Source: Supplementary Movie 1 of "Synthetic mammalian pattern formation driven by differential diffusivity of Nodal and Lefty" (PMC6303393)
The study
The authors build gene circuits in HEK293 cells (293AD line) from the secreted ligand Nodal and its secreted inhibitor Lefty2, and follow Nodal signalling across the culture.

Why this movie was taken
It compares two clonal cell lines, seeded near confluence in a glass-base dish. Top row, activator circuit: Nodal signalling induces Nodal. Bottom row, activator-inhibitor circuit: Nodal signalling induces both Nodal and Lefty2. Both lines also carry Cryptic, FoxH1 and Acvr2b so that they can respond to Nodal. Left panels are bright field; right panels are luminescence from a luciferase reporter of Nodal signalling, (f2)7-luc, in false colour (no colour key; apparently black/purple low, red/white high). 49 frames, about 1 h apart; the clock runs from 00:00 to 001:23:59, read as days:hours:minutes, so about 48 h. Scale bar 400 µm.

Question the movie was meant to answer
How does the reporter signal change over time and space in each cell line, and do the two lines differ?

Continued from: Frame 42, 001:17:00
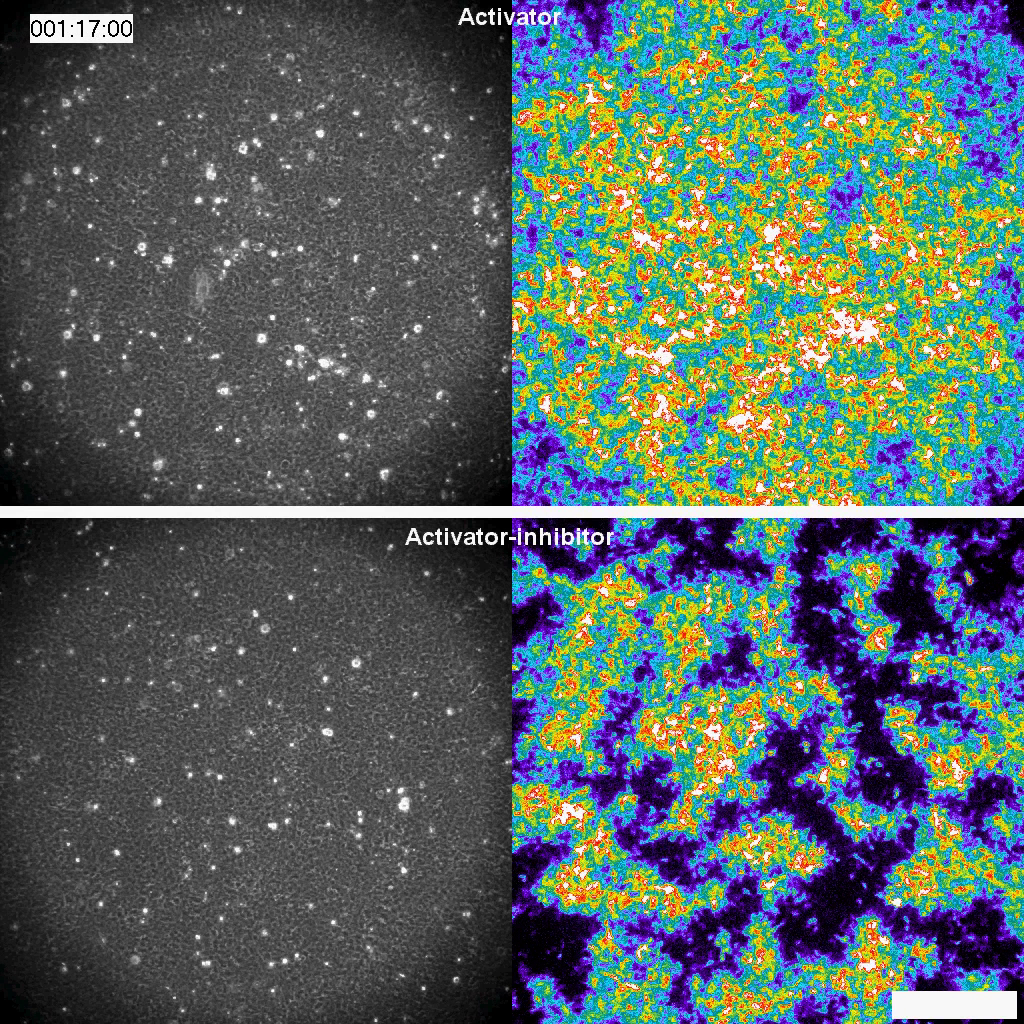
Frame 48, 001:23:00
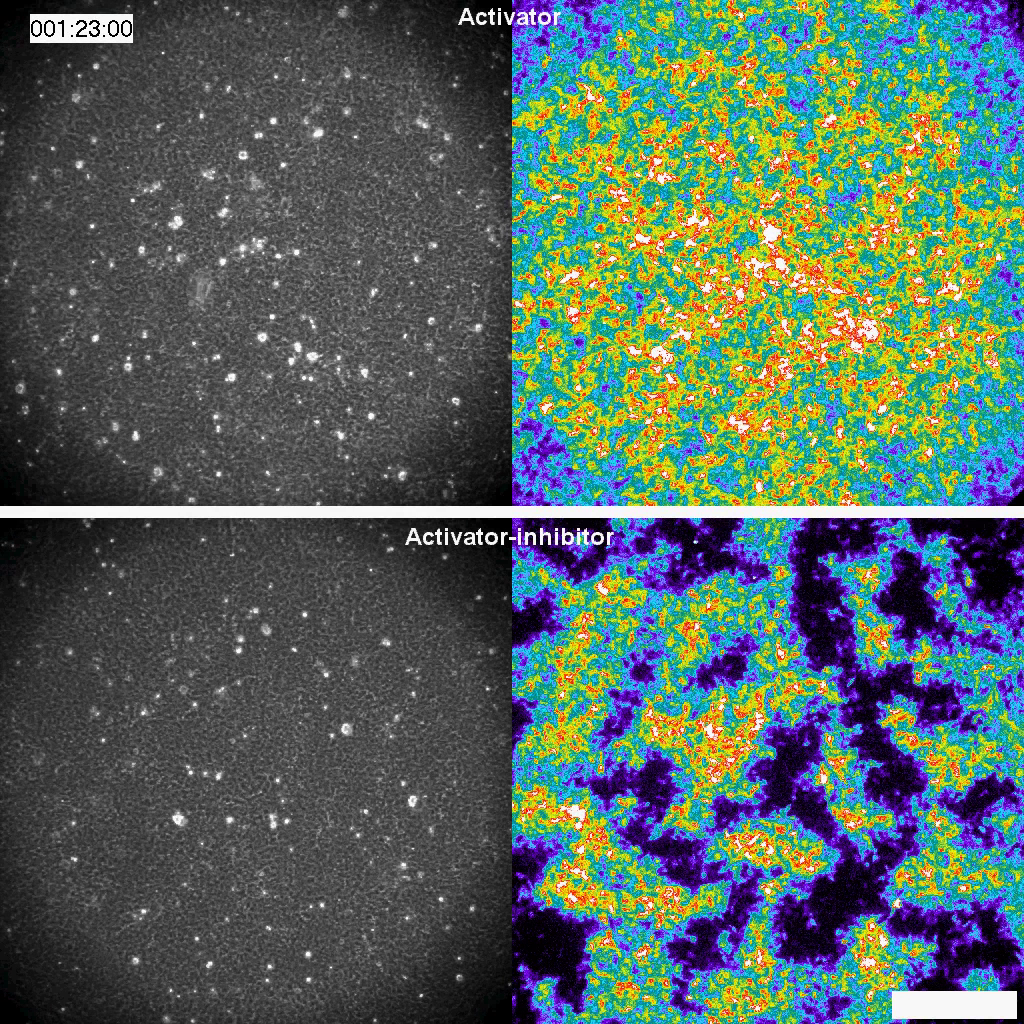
The two circuits now hold different states: the activator sheet is active almost everywhere, while the activator-inhibitor sheet remains a network of active cells cut by silent corridors, with about four fifths of it reporting. In the activator line, the last interior weak islands nearly disappear as the strongest cells dim slightly and the elongated domain holds steady, so reporter activity evens out. That fits relay having run out of unrecruited cells, with output limited by receptors, Smads, promoter capacity or luciferin.

In the activator-inhibitor line, patches keep their layout and margins now advance only a few micrometres in six hours, with enclosed gaps narrowing and thin bridges joining neighbours. All its patches dim together within one hour at about 42 h, rebound by 44 h, peak at 44–45 h and then dim together again, and the silent corridors rise and fall faintly with them. Such synchrony within an hour, absent from the activator dish, points to a dish-wide metabolic or detection change rather than patch-by-patch feedback. The persistent corridors support Lefty2 restraining Nodal relay, but continuing slight creep means this is slowed spreading, not a proven stable pattern; clonal differences in Nodal output remain possible without a Lefty2-removal test.

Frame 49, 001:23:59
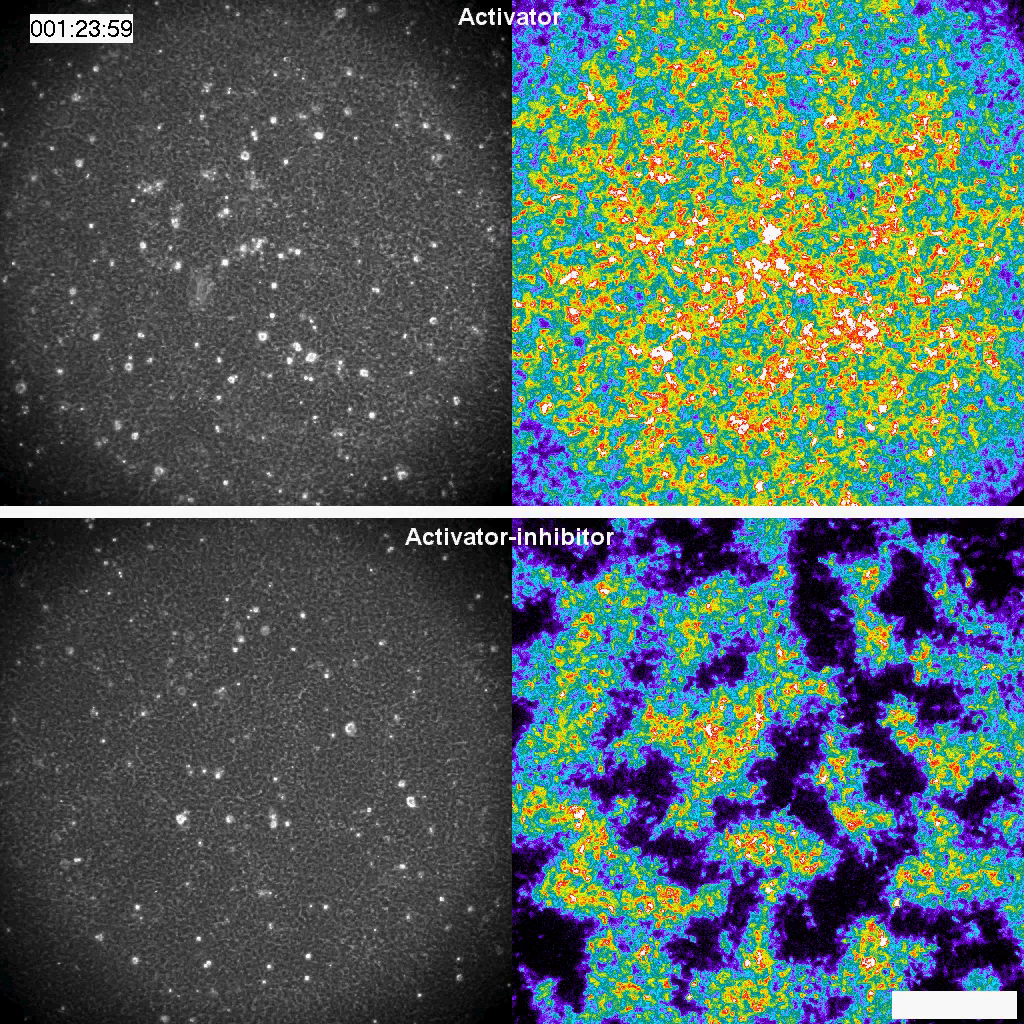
Both circuits end the movie in the states they had already reached: Nodal signalling fills almost the whole activator sheet and stays mosaic in the activator-inhibitor sheet. Over this last hour the activator cells barely change, as expected once relay has few cells left to recruit. The activator-inhibitor patches dim again, the strongest cells most noticeably, yet patch margins and silent corridors stay almost where they were.

Because separate patches fade together without their edges clearly retreating, a culture-wide drop in luciferase output, from luciferin, metabolism or detection, remains likelier than local loss of signalling. The activator's steadiness means any such drop is not equally visible in both lines, so rising Lefty2 lowering Nodal response throughout the sheet is also possible. One hour cannot separate these.

Overall, the lines clearly differ: Nodal feedback alone spreads nearly everywhere, whereas adding Lefty2 induction coincides with slower spread that still leaves about a quarter of the sheet silent, as corridors and gaps within a largely connected active network. The movie supports Lefty2 restraint, but cannot exclude clonal differences or show that the pattern is permanent.

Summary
Both clonal HEK293 sheets sense secreted Nodal through Acvr2b and Cryptic; Smad2/3 with FoxH1 then drives luciferase and more Nodal. In the activator-inhibitor line the same signal also induces Lefty2, which blocks Nodal. Both sheets begin as a mosaic of scattered active cells. Activity is lowest at about 9 h, then recovers, earlier and more strongly in the activator-inhibitor line. From about 13–18 h, active cells recruit neighbours into patches too quickly for division alone to explain, probably by short-range Nodal relay. The activator's active area doubles about every 3 h from 12 to 26 h, as positive feedback should give; its foci link into chains from about 26 h, fill most gaps by 35 h and cover nearly the whole sheet by 41 h. Activity then levels off and evens out, suggesting saturation. Activator-inhibitor growth loses pace from about 18 h and is overtaken at about 27 h. Its patches keep brightening, creeping and joining, from about 46% of the sheet at 29 h to 64% at 35 h and 76% at 41 h, with little net gain afterwards. About a quarter of the sheet is still silent at 48 h. Lefty2 probably raises the threshold for recruitment outside the patches.

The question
Reporter activity changes from sparse cells to patches in both lines, and then the lines diverge. The activator line fills almost completely, while the activator-inhibitor line ends as a largely connected active network cut by silent corridors. The movie answers this descriptive question clearly: 00:00 and 12:00 show scattered activity, 001:05:00 shows patches in both, and 001:17:00 and 001:23:59 show filling versus lasting gaps. It only partly answers why. The activator-inhibitor line led at 12–18 h, so generally poor responsiveness is an unlikely explanation, and it grows more slowly than the activator even when both cover the same area, so crowding is not the whole reason. The timing fits Lefty2 build-up. But each circuit is represented by one clone and one field, Lefty2 is neither measured nor removed, and slow creep leaves permanence unproven.

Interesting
Activity dips before relay begins, and many initially bright cells fade without founding domains. Seeding or a medium change may have reset the Nodal pool, so early activity would be a poor predictor of later foci. The dip is clear; its cause is a guess, and luciferase wearing out in luciferin could add to it. Tracking individual cells while measuring or replacing the medium would test this.

The activator-inhibitor line spreads earlier yet slows sooner, and about a quarter of its isolated active cells go silent between 24 and 29 h, against very few in the activator. Lefty2 may accumulate more slowly than Nodal acts, giving a window for expansion before restraint. In human gastruloids, removing both Lefty genes makes Nodal activity spread earlier and faster (PMC8789905), so Lefty can act mainly as a brake on relay. I am moderately confident of the sequence, less of the cause. Lefty2 knockout in the same clone, or adding Lefty2 at different times, would test it.

Neighbouring cells keep very unequal activity even in the filled activator sheet and inside activator-inhibitor patches. Shared ligand may not equalise responses because receptor, Smad or reporter levels differ. The unevenness is clear; its source is uncertain. Saturating Nodal, with a constitutive second luciferase and nuclear Smad2 imaging, would separate response from reporter noise.

